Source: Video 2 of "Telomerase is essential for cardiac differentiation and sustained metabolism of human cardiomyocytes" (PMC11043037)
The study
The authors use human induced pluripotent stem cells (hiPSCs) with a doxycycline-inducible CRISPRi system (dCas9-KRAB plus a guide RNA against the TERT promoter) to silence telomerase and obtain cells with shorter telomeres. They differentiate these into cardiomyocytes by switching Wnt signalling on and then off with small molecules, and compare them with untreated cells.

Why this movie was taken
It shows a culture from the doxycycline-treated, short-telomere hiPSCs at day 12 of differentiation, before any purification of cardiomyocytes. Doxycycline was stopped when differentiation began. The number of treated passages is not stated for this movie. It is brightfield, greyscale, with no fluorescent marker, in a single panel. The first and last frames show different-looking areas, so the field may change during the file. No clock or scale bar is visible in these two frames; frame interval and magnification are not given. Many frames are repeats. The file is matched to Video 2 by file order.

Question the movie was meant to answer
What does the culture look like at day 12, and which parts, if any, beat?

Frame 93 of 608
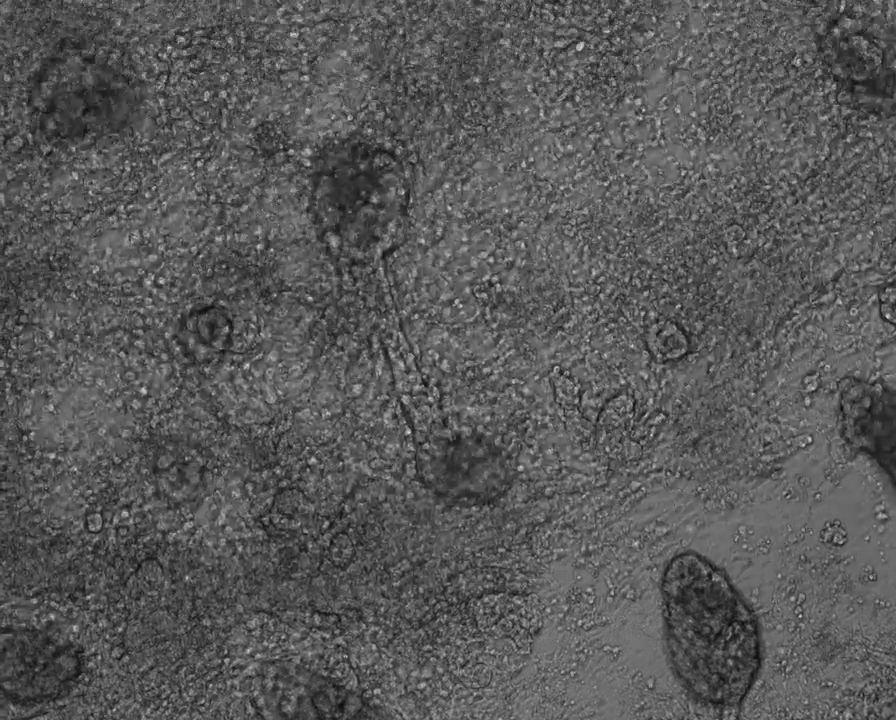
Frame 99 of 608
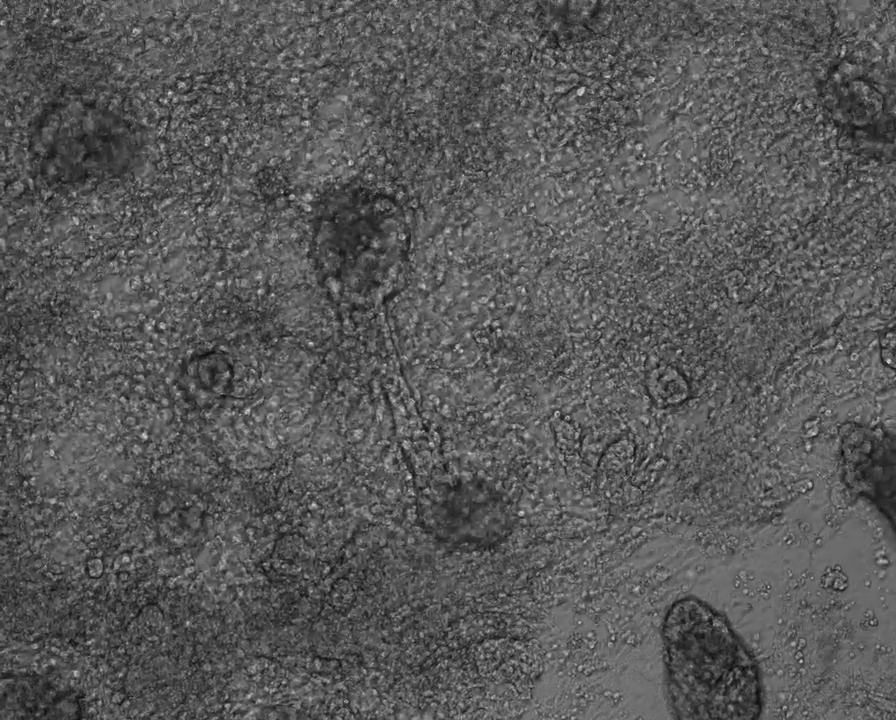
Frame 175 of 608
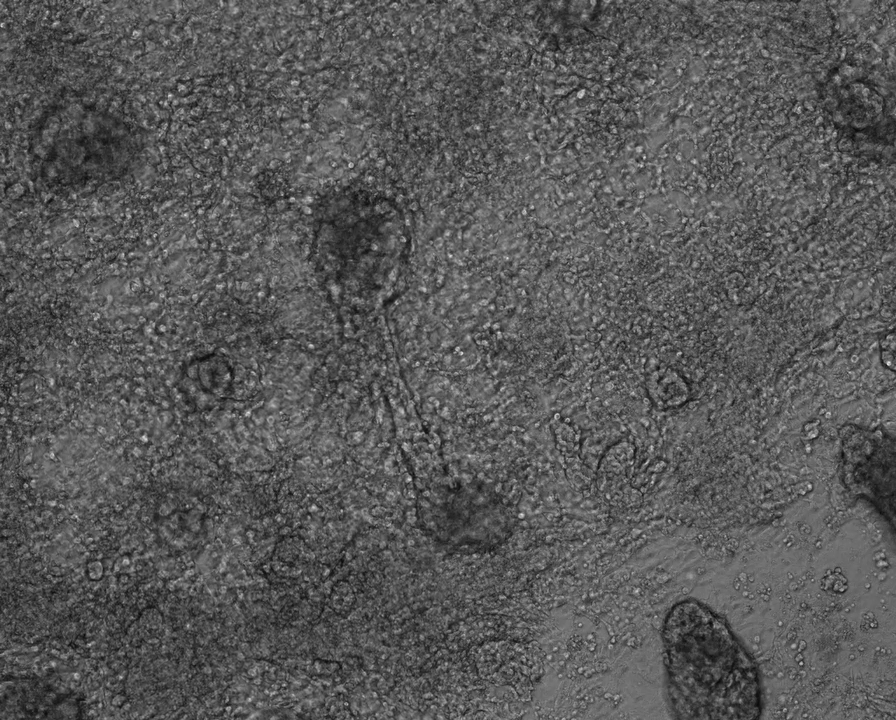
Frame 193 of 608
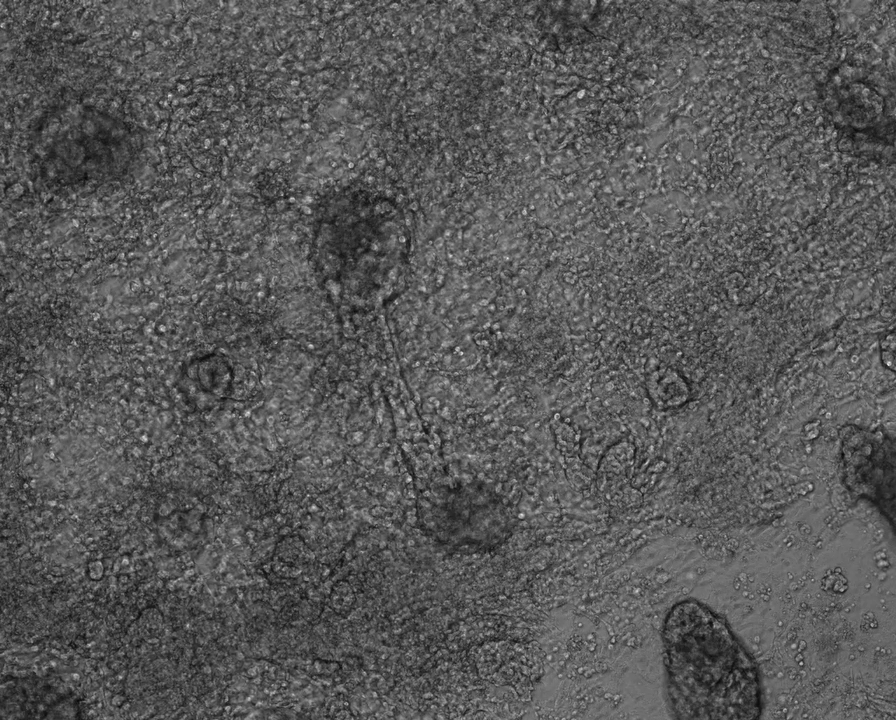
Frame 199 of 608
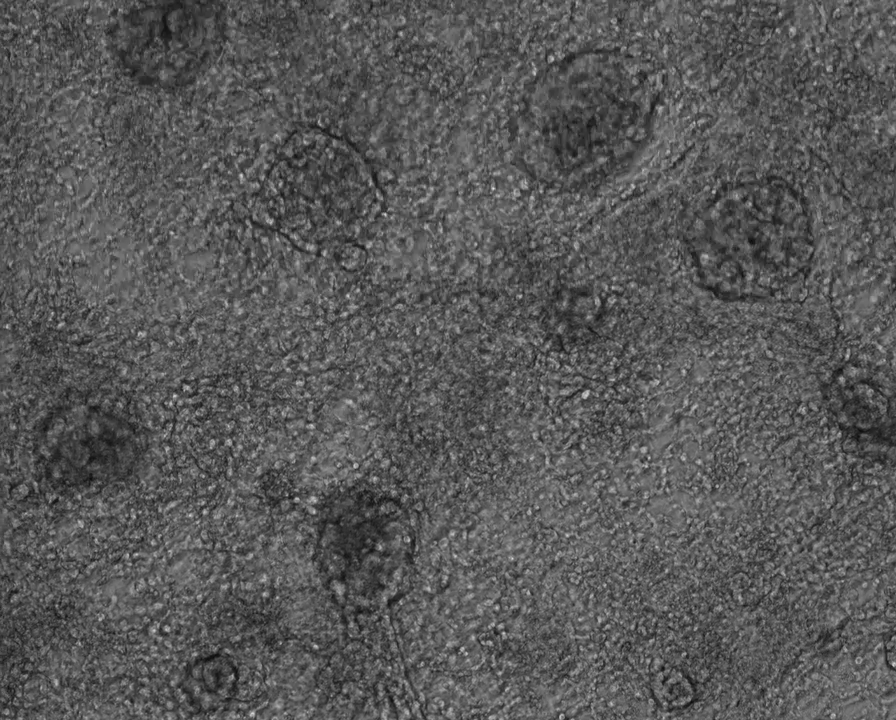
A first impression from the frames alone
Neighbouring islands keep different beat intervals and drift out of phase. Seen: the corded mound repeats after about 63 frames, the large mound after about 70 and the oval mound after about 78, while the dense mass rests for roughly 100. Two mounds that start together near frame 105 are several frames apart at the next beat. Established: well-coupled cardiac tissue is normally captured by its fastest pacemaker. Inference: continuous-looking tissue contains electrically isolated islands that each pace themselves, so weak coupling or non-cardiac barriers may matter as much as cardiomyocyte number. Repeated frames add uncertainty to the intervals, but the sites are compared on the same frames.

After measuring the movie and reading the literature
Some neighbouring heart-cell patches beat at different intervals
In one culture that made few heart cells after telomerase was silenced, six contracting patches that could be followed for two or three beats had intervals from about 60 to about 101 frames, although other fields of the same culture beat nearly together.

What is missing comes first. No voltage or calcium signal, cell-type marker, clock or replicate exists here, so electrical isolation and any effect of telomeres are untested. Drift over many beats is also untested, because most mounds beat once or twice in view. A phase test of all contraction centres went partly against the claim: 3 of 6 fields of this culture are more synchronous than random timing, and 3 of 6 are not.

What is seen is narrower but real. Of 10 moving sites followed through registered frames, 6 gave an interval. The corded mound fires at frames 106 and 168, the large bottom-left mound at 36, 106 and 174, the oval mound at 56 and 134, and the left mound at 126 and 186. A bottom-left edge patch repeats after 65-71 frames and a small dense spot after about 101. Two pairs change their lag by about 4-8 frames, while two other pairs keep it. The reader's three mound intervals are therefore right within error; the dense mass rests for at least 75 frames, and 'about 100' is not measured. The decoded steps at the corded and bottom-left onsets are not repeats. The longest intervals cross the stage move, but the bottom-left mound gives 70 frames across it and 68 within one field.

The other movies give a mixed control. The long-telomere culture moves everywhere and is phase-clustered in 3 of 4 segments. The reversed culture moves almost everywhere with a median period of 24 frames, yet its phases exceed random in 0 of 6 segments, at coarse sampling. So the movies do not show that restoring telomerase restores synchrony.

The likeliest reading is that few cardiomyocytes formed, in patches set among other cells; some patches are linked and some pace themselves. The paper reports roughly 8-29% troponin-positive cells against 53-63% in controls, and more of other cell types. A slow or intermittently blocked single network remains possible, at about one in four. A coupling defect cannot be separated from low cell number; the paper finds connexin 43 present and its message unchanged at day 60.

The paper plots whole-well beat rates and traces but, in what I read, no timing between regions. Nearest known work shows human cardiomyocyte clusters keeping different intervals until touched together. What is left is an unreported but ordinary detail of poor differentiation in one culture. A long voltage recording with troponin and connexin staining of the same day-12 field would decide it.

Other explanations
1. One slowly or intermittently conducting network with variable block or beat-to-beat jitter (about 25%). For: 3 of 6 segments more synchronous than random, constant lags in two pairs, similar intervals of 60-71 frames at four of six sites, and fibroblast bridges that synchronise intermittently. Against: intervals of 78 and 101 frames and two changed lags; but only 1-3 beats per site.
2. Cell-intrinsic coupling failure from short telomeres (about 5%). Against: Cx43 present and GJA1 unchanged at day 60, and scarcity is sufficient. Day-12 coupling was not measured, and Video 3 does not show restored phase.
3. Repeated-frame, pan or edit artefact (about 3%). Against: sites share the same frames, key steps are not repeats, and the bottom-left interval is 70 across and 68 within. It bears most on the oval and dense-spot intervals, which cross the pan.
4. Passive tugging read as beats (about 2% for the main sites). It does occur at frame 160.
5. Some mounds contract but are not cardiac: cannot be excluded without a marker.

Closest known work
Nearest: PMC8178324 (opened, passages). Two hES-cardiomyocyte clusters keep different intervals before contact (1.97 and 1.21 s), synchronise on contact and separate again when cut; capture by the fastest is not a universal rule. Same principle; there the clusters were joined on purpose. Left as new here: only that this is visible in a telomerase-silenced day-12 culture.
PMC3123623 (opened, passages): unconnected cardiomyocytes beat independently and fibroblast bridges give slow, intermittently lost synchrony; mouse cells on a chip.
PMC6438583 (opened, passages): rat monolayers conduct at up to about 75% non-conducting cells through branching paths; relevant to 8-29% cardiomyocytes, not hiPSC.
PMC8886216 (opened, passages): video method finding regions whose lag changes over time; same type of measurement.
PMC3485380 (opened, passages): counts beating areas per well; no phases in the passages read.
None concerns telomerase.

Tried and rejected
My first reading, that both other movies share one rhythm, was narrowed: the onset-phase test exceeds random in 0 of 6 Video 3 segments and 3 of 4 Video 1 segments. Mean pairwise speed correlation was rejected because settling after the pan gives 0.79 in segment 105-193; it also gave only 0.21-0.55 in Video 3. Displacement correlation is 0.35-0.60 in Video 2, 0.46-0.58 in Video 3 and 0.60-0.64 in Video 1, so the groups overlap. Periods of 43-44 (median in one of two Video 1 segments) and 14 frames (up to a quarter of tiles in Video 3, at the search limit) were read as harmonics, which is an assumption. The 66-, 22.5- and 24-frame folding periods were imposed. Bare-area motion at 401-473 is low-texture noise. First frames after pans were ignored. No clock or scale bar, so no rates in seconds or distances.

